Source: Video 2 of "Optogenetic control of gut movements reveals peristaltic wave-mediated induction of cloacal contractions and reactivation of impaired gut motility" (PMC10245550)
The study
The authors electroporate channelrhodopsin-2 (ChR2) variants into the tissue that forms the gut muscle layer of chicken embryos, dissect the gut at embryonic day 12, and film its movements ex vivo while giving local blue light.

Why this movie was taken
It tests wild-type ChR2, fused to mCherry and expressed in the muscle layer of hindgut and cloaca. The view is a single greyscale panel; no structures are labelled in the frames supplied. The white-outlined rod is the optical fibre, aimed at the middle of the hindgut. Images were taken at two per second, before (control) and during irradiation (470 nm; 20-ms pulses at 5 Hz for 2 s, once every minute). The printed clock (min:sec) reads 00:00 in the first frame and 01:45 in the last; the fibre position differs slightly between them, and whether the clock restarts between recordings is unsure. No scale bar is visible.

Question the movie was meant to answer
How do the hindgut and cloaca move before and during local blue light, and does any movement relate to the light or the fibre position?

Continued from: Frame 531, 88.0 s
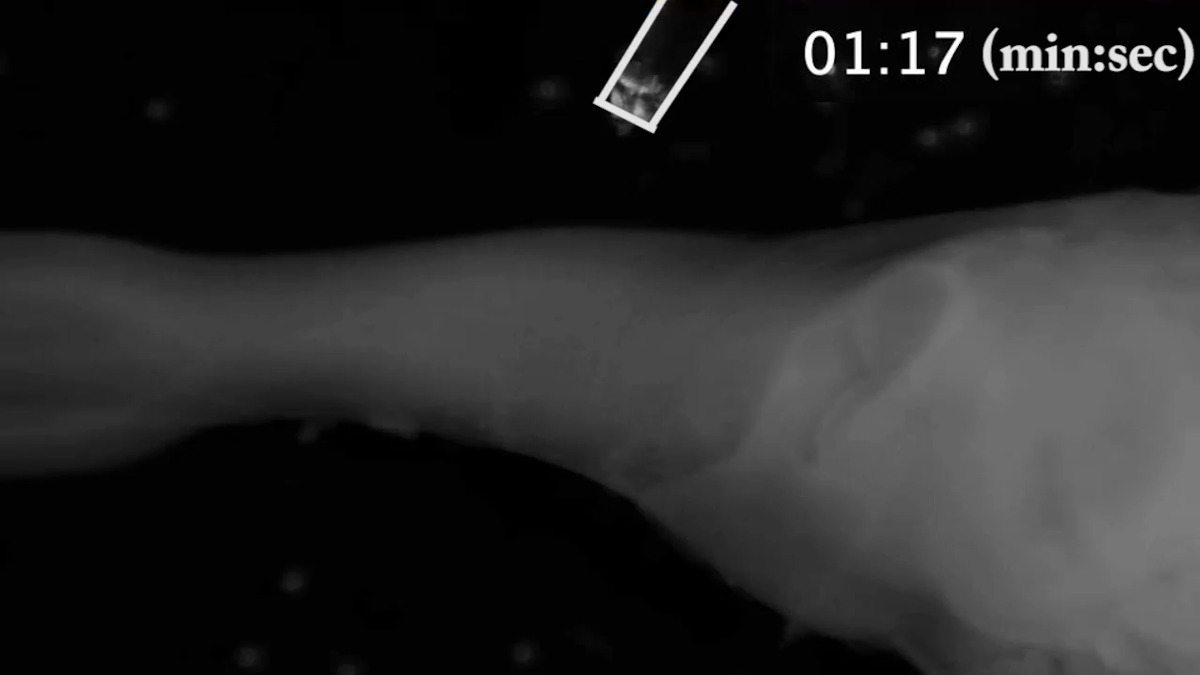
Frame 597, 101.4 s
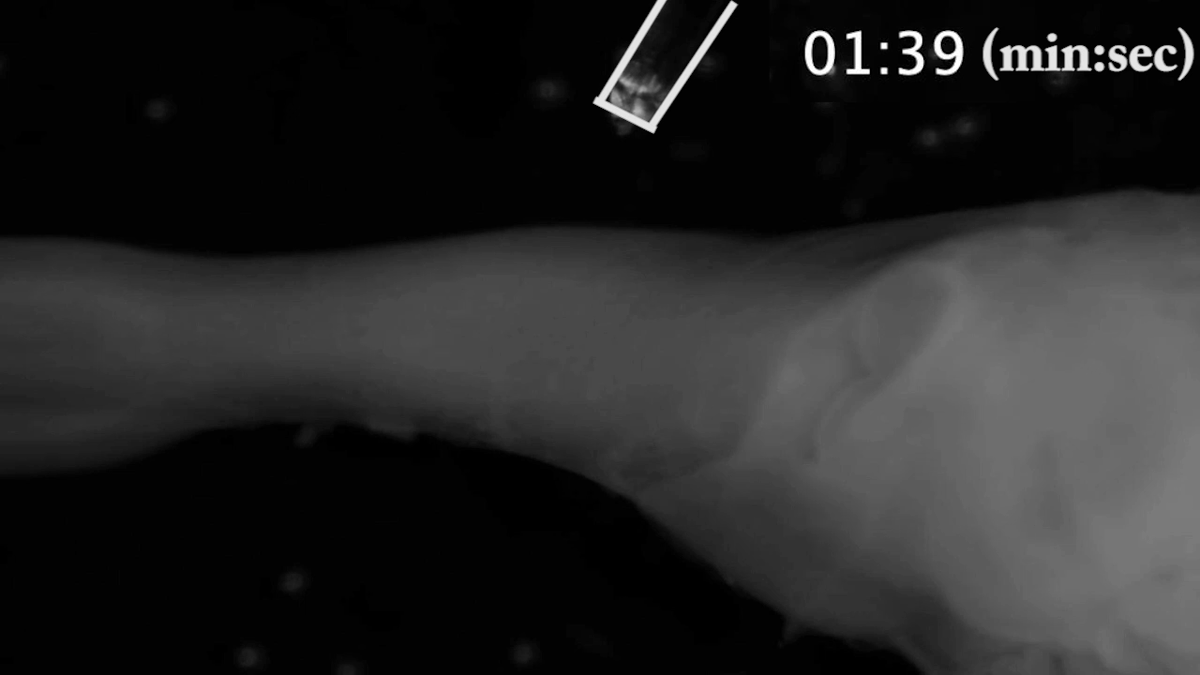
The hindgut is settling after the intrinsic wave, and the second light train has produced no visible delayed contraction. From 01:17 to 01:39 the oral segment slims slightly and its tapered lumen fades to a fainter, blunter outline, while the mid-hindgut flank facing the fibre regains a little fullness. This slow drift fits circular muscle relaxing as calcium is cleared. No dip forms at the junction, and the cloaca makes no abrupt pull like the two that ended the earlier waves, in keeping with a wave that never reached it.

The first train was followed by a ballooned oral segment at 00:39, 24 s after its onset. At the same delay after the second train, 01:39, the oral segment is slim, which weakens the idea of a slow, light-timed effect, although refractoriness after the recent wave could differ between trains. Weak depolarisation remains a plausible explanation for both failures. If intrinsic pacing had kept the previous interval of about 29 s, another oral swelling would have peaked at about 01:37, and none has.

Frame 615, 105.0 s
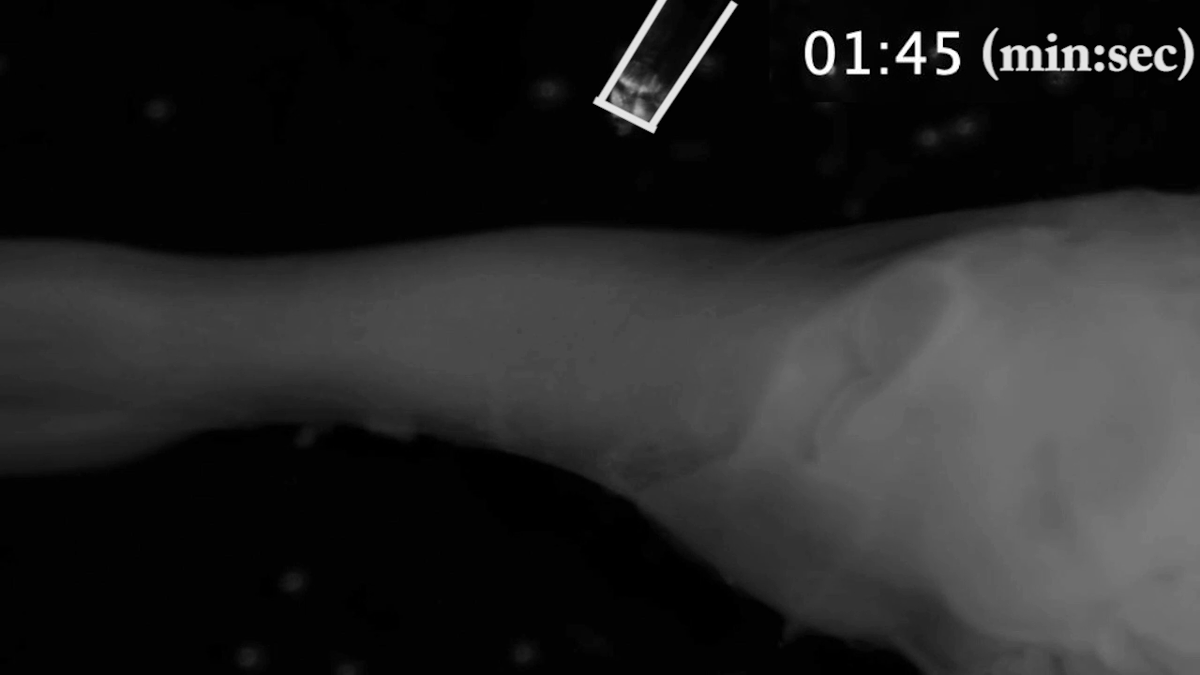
The hindgut ends the recording at rest, with its circular muscle probably between waves. From 01:39 to 01:45 the oral segment holds its width, its faint lumen fades slightly, the waist stays as it was, and neither the mid-hindgut beside the fibre nor the cloaca contracts. No oral swelling has come, about 37 s after the waist was last tightest near 01:08, so intrinsic pacing is indeed irregular, or slowed after a weak wave.

Thirty seconds after the second train began, no new wave has followed it. That further weakens any link between the first train and the wave at 00:39, although two trains are few. Overall, hindgut waves ran from oral end toward cloaca with or without light, and none began beside the fibre. Two of the three, one of them without light, ended in an abrupt pull from the cloaca; the one that faded early did not. Wild-type ChR2 probably passed too little current here to bring coupled muscle to threshold. A slower-closing variant, ChR2(D156C), does evoke waves in embryonic chick caecum (PMC11903454), so the stimulus method itself can work; expression here cannot be judged.

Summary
The hindgut propels fluid with travelling waves: excitation probably spreads between coupled circular-muscle cells, calcium enters and each band tightens, then relaxes. In the control recording, the oral segment ballooned by 00:22 on the printed clock and narrowing moved toward the cloaca until 00:24. At 00:25 hindgut and cloaca then jerked together, the hindgut drawn cloacally, and recoiled by about 00:37. This was probably a cloacal contraction set off by the arriving wave, as known from E12 gut (PMC8874353).

The clock then restarted for the irradiation recording. The first light train, 00:15 to 00:17, met a quiet gut and moved nothing visibly. A similar wave followed: oral swelling at 00:39, mid-hindgut flattening by 00:43, then a stronger pull from 00:43 to 00:46 and recoil by 00:51. A third wave tightened the waist by 01:08 but faded beside the fibre by 01:13, with no pull, before the second train at 01:15 to 01:17. The gut was at rest at 01:45. Pacing by interstitial cells of Cajal is plausible from other work; these frames show movement, not its pacemaker.

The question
The movie answers largely in the negative for light. The hindgut makes oral-to-cloacal waves before irradiation and between trains, and the cloaca probably contracts at the end of those that arrive: without light at 00:25, and about 28 s after the first train began at 00:43. No wave began beside the fibre. Neither train was followed by tightening there, although flares at the fibre tip at 00:16 and 01:16 suggest that light was delivered. For comparison, in the companion recording of ChR2(D156C) narrowing begins at the fibre within about 2 s of each of three trains, and the cloaca pulls the hindgut some 10 s later; in the mCherry control, waves and cloacal pulls keep no fixed timing to light. Movement here therefore looks unrelated to light or fibre position, but two trains in one gut, with expression unseen, cannot exclude weak effects.

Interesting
First, the cloaca responds only to waves that arrive. The pull came about 4 s after the waist was tightest in waves one and two, and was absent when wave three faded. I am fairly confident of the pattern, from three waves; that the cloaca drives the pull rests partly on other work. Calcium imaging across the junction, and cutting it, would test it here.

Second, in the 00:43 pull the wall specks moved about a third of the waist's width, much farther than the junction, and the tube also narrowed. Longitudinal muscle of the hindgut may contract with the cloaca, or bending may mimic it; confidence is low. Tracking surface marks in two views, with staining for longitudinal muscle, would help.

Third, the wave that faded came about 29 s after the previous one and failed before any new light. Incomplete recovery after the strong contraction might stop it, or chance variation could. Confidence is low from one example. Long recordings without light could relate wave interval to how far each wave travels.

